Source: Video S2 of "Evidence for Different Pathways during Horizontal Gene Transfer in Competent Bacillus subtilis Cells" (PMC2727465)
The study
The authors combine transformation assays in recombination mutants, fluorescence microscopy of tagged proteins and biochemistry to ask how B. subtilis handles different kinds of incoming DNA (chromosomal, plasmid, phage). DNA enters as single strands through an uptake machinery located at a cell pole. RecA is the central recombination protein, which mediates strand invasion.

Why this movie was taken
It is one of several time-lapse series following RecA in live cells after DNA is added. The cells were grown to competence (only about 20% become competent) and given chromosomal DNA; the caption says 15 min after addition. GFP-RecA (the grey-level signal) is a functional fusion expressed from a xylose-inducible promoter, with the wild-type recA gene deleted. Single fluorescence panel, 19 frames, 1 min intervals, played at 6 frames/s. Cells are on agarose pads. No clock, scale bar or cell outline is visible in the frames supplied.

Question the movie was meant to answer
Where is GFP-RecA signal in the cell after DNA addition, and does its shape, extent or position change from minute to minute?

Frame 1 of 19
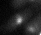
Competent *B. subtilis* cells bind duplex DNA, degrade one strand and pull the other into the cytosol through the membrane channel ComEC, which sits at a cell pole (PMC10564135). Inside, single-strand-binding proteins coat the incoming strand, and loaders such as DprA and RecO help RecA displace them and polymerise on it. The RecA filament then searches the chromosome for a matching sequence and invades it, so that the donor strand can be integrated. The movie tests whether GFP-RecA, the cells' only RecA, stays where DNA enters or spreads into the cell, as a filament reaching toward the nucleoid might.

About 15 minutes after chromosomal DNA was added, one cell already holds much of its visible GFP-RecA in a compact, slightly elongated focus. Many molecules are therefore gathered in one place, probably on DNA, and no distinct thread extends from them yet. The faint haze around the focus is probably unassembled RecA in the cytoplasm. It dimly outlines a rod-shaped cell and continues on both sides of the focus, reaching roughly a cell width beyond it on one side. The focus therefore does not sit at the end of the visible haze, which argues against a strictly polar position, although a division wall would not show. RecA gathered at chromosomal damage or a stalled replication fork could look the same. A neighbouring assembly is dimmer and more diffuse, and another at the field edge is much brighter, so RecA accumulation differs between sites.

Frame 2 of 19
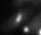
Within one minute the GFP-RecA assembly in the main cell changes from a compact focus into a short rod about twice as long as it is wide. It gains length without getting brighter at its peak, so RecA is probably spreading along DNA or rearranging from the existing pool rather than simply piling up in one place. That fits a filament growing on incoming single-stranded DNA, since RecA polymerises within seconds to minutes in vitro. A bundle turning into the focal plane could look similar, and one interval cannot show which end grows or whether it points toward the nucleoid.

The neighbouring assembly does the opposite: its diffuse signal gives way to a bright, round focus displaced by about a focus width. RecA may have condensed and moved there, or the old assembly dispersed while another formed. Sharper focus could contribute to both changes, but would not by itself explain the displacement.

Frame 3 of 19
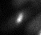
The main cell keeps its GFP-RecA rod and adds to it. The rod is brighter throughout, most strongly near one end, and only slightly longer, while the surrounding haze changes little. In the previous interval RecA mainly spread out; now it is probably also being recruited, packing more molecules along the same stretch or bundling filaments side by side. The brighter end could be where RecA loads, but the signal shows neither filament polarity nor DNA entry. Better focus could account for some of the gain.

The neighbouring focus, which lay at the near end of its cell's diffuse GFP-RecA, is gone within the same minute and leaves no rod behind. Bleaching would not erase one assembly while another brightens. If RecA had come off the DNA, which ATP hydrolysis promotes, it should have spread through that cell, yet the diffuse signal there does not rise. The cell runs out of view, so some released RecA could be missed, but movement out of the focal plane is at least as likely. That focus was therefore transient in view, so the condensation suggested earlier did not give a lasting visible assembly there.

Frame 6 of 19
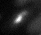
The GFP-RecA assembly in the main cell now has a dimmer thread beyond its dense body, and the whole structure lengthens by about a third in three minutes. The thread starts as a faint tail, reaches farther by the second minute, then mainly brightens, so RecA seems to extend first and fill in afterward. Earlier work described RecA threads forming after DNA addition, thought to guide incoming strands from the uptake pole to the nucleoid (PMC2216020); this may be one, though neither landmark is visible.

The dense body does not hold still. As the cells drift, it lags behind the diffuse outlines of its own cell and its neighbours, shifting about half its width away from the new thread, while the assembly turns by about 15° toward the cell's long axis. Measured against those outlines, both ends move outward, the body end more than the tip. RecA could be polymerising at both ends, or a bundle could be sliding and straightening, so growth outward from a fixed loading site is not supported. Signal gathers at the body end and falls in the middle of the former rod, while the total rises only modestly relative to the haze. Much of the change is therefore probably existing RecA rearranging, although a thread swinging into focus could contribute. The assembly at the field edge brightens, then nearly disappears, by disassembly or by moving out of view.

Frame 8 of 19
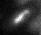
RecA becomes more evenly spread along a nearly straight structure. In the first minute the thread gains a thin, tapering tip; in the second its signal rises relative to the body and it ends in a blunter, brighter tip. The assembly lengthens by less than 10% over both minutes, so this is mostly filling in after the earlier extension. The body end, which had been moving outward, now nearly keeps its place.

The haze looks brighter through display rescaling. Measured against that haze, the body's peak falls by about a third, the far thread gains roughly 15% and the total hardly changes. RecA is therefore probably being redistributed from body to thread, by unbundling, sliding or release and rebinding along the DNA, rather than added from the cell pool. Uniform bleaching would not change their ratio, but the whole structure tilting into one focal plane would also level it.

The edge assembly briefly reappears and fades again, so moving in and out of view now seems likelier than lasting disassembly.

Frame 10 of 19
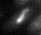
The RecA assembly becomes polarised again without growing. In the first minute, signal gathers into a dense region near the former body end, while the thread dims relative to it. By the second minute that region is a compact focus, with a weaker patch partway along the thread. The surrounding haze darkens too, so the display has rescaled, but the steeper contrast near the end is real. The total signal relative to that haze stays nearly constant, so the focus is better explained by RecA already in the assembly packing closer together than by a large new supply from the cell. Loading on newly imported DNA, with loss elsewhere, remains possible. The thread also looks broader and softer, so its far part may have tilted slightly out of focus.

Overall length barely changes, so extension has paused and the earlier levelling was reversible. The whole structure turns by roughly 10–15°, mostly in the second minute, and its bright end shifts by about half its own width. The diffuse outlines of the surrounding cells do not turn with it, so the thread probably swings inside its cell. That fits a flexible bundle with a loose attachment, or none.

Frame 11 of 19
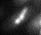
RecA now forms two equal foci along the thread rather than one strong one. The partway patch noted earlier stays in the same place in the cell and hardly changes its signal relative to the haze. The end focus loses about a sixth of its peak and shifts by roughly a third of its width away from the patch, so the two match mainly because the end focus weakened and separated. A dimmer bridge joins them, and the total signal is unchanged, as expected if RecA is redistributed within one structure. The patch could be a second loading site, a bundled or folded stretch of filament, or a point where the thread contacts the chromosome; GFP-RecA alone cannot distinguish these.

The far thread recovers relative to the end focus and looks narrower and crisper, with at most a small gain in length. This favours its having tilted out of focus earlier over thinning by ATP hydrolysis. 

Two other sites brighten. The edge assembly comes faintly back into view, and separately the neighbouring cell begins to gather GFP-RecA at the field boundary, on top of its diffuse signal.

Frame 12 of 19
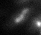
RecA in the main cell stays assembled as a thread, but its two foci become less distinct. They stay close to their places while the bridge between them now almost matches them, and the partway focus loses about a quarter of its signal relative to the haze. RecA may be spreading along the DNA away from these sites. The whole thread also looks broader and softer, and slight defocus would blend the foci in the same way. Most of the overall dimming is display rescaling to a much brighter neighbour; against the haze the total falls by only about a tenth, which is weak evidence for RecA loss.

The thread turns by about 5° and bends near its far tip, where a weaker swelling appears, with at most a small loss of length. The tip swings farther than the two foci, which suggests a flexible thread rather than drift of the whole cell.

The neighbouring cell now shows a compact, intense RecA focus within its diffuse signal, where brightening had begun a minute before. This is separate from the edge assembly seen earlier, which is still faintly visible farther along the field boundary. RecA may have condensed in that cell, although a focus moving into view or into the focal plane remains equally plausible.

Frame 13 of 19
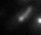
RecA in the main cell returns to a single dense focus at one end, with a thinner, more even thread leading away from it. The end focus brightens by about a quarter relative to the haze, while the partway site keeps its previous signal and now simply matches the rest of the thread. The thread also looks narrower and crisper, so part of the gain may be better focus. RecA had probably left the partway site during the previous minute, so that cluster was transient, whereas the end focus persists.

The thread straightens but keeps nearly the same length and orientation, so RecA reorganises without net growth. Both ends shift mostly along its own axis, and the diffuse outlines of all the cells shift by a similar amount in the same direction, so this is drift of the field. Allowing for it, the end focus lies within a fraction of its width of the previous end focus and well away from the partway site, so there is no sign of loss at one end balanced by growth at the other. The neighbouring cell keeps an intense RecA focus, although it is now cut off by the field boundary.

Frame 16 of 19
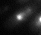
RecA becomes strongly concentrated at the end site again, and the thread then loses definition. Over the first two minutes the end focus brightens by about half relative to the haze while the thread stays distinct; the thread looks much dimmer by the second minute mainly because the display rescales to the focus. In the last minute the focus stays intense, and the thread itself drops by roughly a fifth, leaving a short stub and a faint patch near the old tip.

The assembly's total signal changes by no more than about 20%, so RecA probably packed more closely at the end, partly by drawing on nearby thread, with at most modest recruitment from the cell pool. ATP hydrolysis releasing RecA from the thread could add to the last step. Strand invasion could also end with filament disassembly, but nothing here reports DNA exchange. The remnant is broad and soft and the assembly turns by about 10° while the neighbouring cells do not, so the thread may partly have tilted out of focus.

This repeats the earlier polarisation, supporting a persistent end site with a changeable thread. The neighbouring cell keeps its intense RecA focus.

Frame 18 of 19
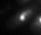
RecA in the main cell is again organised as a continuous thread joined to the end focus, now with a marked curve. Where the thread had broken into a stub and a separate patch, a dim arm runs unbroken from the focus, swings steeper in the first minute, then bends back toward the old tip region. The arm near the focus recovers, while the far tip gains nothing. Recovery this quick favours much of the missing thread having been out of focus rather than released by ATP hydrolysis, although RecA can also reload within a minute. The bend supports a flexible filament bundle.

The end focus shifts by about half its width toward the thread, far more than the surrounding cells drift. For one minute a faint extension trails behind it on the side away from the thread, roughly where the focus had been, so some RecA may have lagged as the focus moved. The structure shortens by roughly a fifth in projection, through bending, tilting, or loss of RecA at the end. The focus also dims and softens for a minute before recovering, too brief to count as turnover. The end site therefore persists but is mobile. In another study, foci of the RecA partner RecX were static at the pole and dynamic elsewhere (PMC3527212), so a moving RecA focus would fit a site that is not fixed at the uptake pole.

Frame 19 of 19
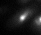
RecA keeps its end focus in the main cell while the thread loses its curve within a minute. The focus hardly moves but broadens along the thread's axis, and the near arm now leaves it as a straight, tapering extension. The far part, which had bent toward the old tip, becomes harder to follow, but its signal falls only slightly relative to the haze. The bend was therefore a passing shape, as expected of a flexible RecA bundle. RecA may have come off the distal DNA, but a loss this small is equally well explained by the thread straightening or tilting.

The neighbouring cell's RecA focus persists, and a dim, hooked extension beside it becomes clearer, possibly a second thread.

Over the series, RecA changed from a focus to a rod and then to a thread that lies roughly along the cell's long axis and repeatedly remodelled around a persistent, mobile end site. This fits dynamic filaments on incoming DNA, but the movie marks neither the uptake pole nor the nucleoid and does not report strand exchange.

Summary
In competent *B. subtilis*, DNA enters as single strands, and RecA is known to coat such strands and drive pairing with the chromosome. At the start of the series (0 min, about 15 min after DNA addition), the main cell gathers GFP-RecA in a compact focus, which becomes a rod by 1 min. By 5 min the assembly has lengthened, turned toward the cell's long axis and gained a dimmer thread, which evens out by 7 min. From 9 to 12 min RecA redistributes with little net growth: it concentrates near one end, shows two equal foci at 10 min, then returns to one end focus with an even thread. By 15 min the focus dominates and the thread is largely lost from view. A curved thread is visible again by 17 min, and at 18 min a focus with a straight, tapering extension remains. Relative to diffuse signal, the assembly gains roughly a third over the first four minutes, then varies by only about 20%, so most later change is RecA rearranging within it. Filaments remodelling on incoming DNA probably explain this, but tilt and focus changes contribute an unknown share. A neighbouring cell gains an intense focus of its own from 10–11 min.

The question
Partly answered. GFP-RecA sits in a focus, rod or focus-plus-thread, and its shape, extent, brightness pattern and position change between minutes. Frames 1, 2 and 6 show focus, rod and thread; frames 10–13 show redistribution at nearly constant length; frames 16–19 show the thread losing definition, returning curved and straightening. Diffuse GFP-RecA continues about a cell width beyond the end focus, so the assembly probably lies along the cell's axis away from the visible end, but no membrane or nucleoid marker confirms this. After allowing for field drift, the end focus is the same site across frames 10–13. The movie has no no-DNA control; earlier work found threads in 7% of cells with chromosomal DNA and 0.5% without (PMC2216020).

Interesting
1. The assembly grows as a dim thread that fills in afterward (frames 3–8), yet its dense body also shifts the other way, so it is not growing from a fixed anchor. A few filaments may lead and others bundle alongside, or a bundle may slide or tilt into focus. Confidence is moderate for the sequence, low for the mechanism. Rapid z-stacks with fixed display scaling and super-resolution imaging would test it.

2. A second focus partway along the thread becomes equal to the first because the end focus weakens, then disappears within about two minutes (frames 10–13). It could mark a chromosome contact, another loading site or a folded stretch. Two-part threads also appear in other cells of the same experiment, so this is not peculiar to one cell. Confidence is moderate for the change, low for its cause. Photobleached marks on the thread, with labelled DNA and nucleoid, would separate these.

3. The thread turns, bends and straightens while neighbouring cells do not turn, and its end focus shifts (frames 8–10 and 16–19), suggesting a flexible bundle on a mobile attachment or none. Confidence is moderate for the movement, low for the attachment. At chromosome breaks, RecA lacking ATPase activity forms fewer and less dynamic threads (PMC9769622); the same test with membrane and ComEC markers in competent cells would show whether turnover drives this motion.

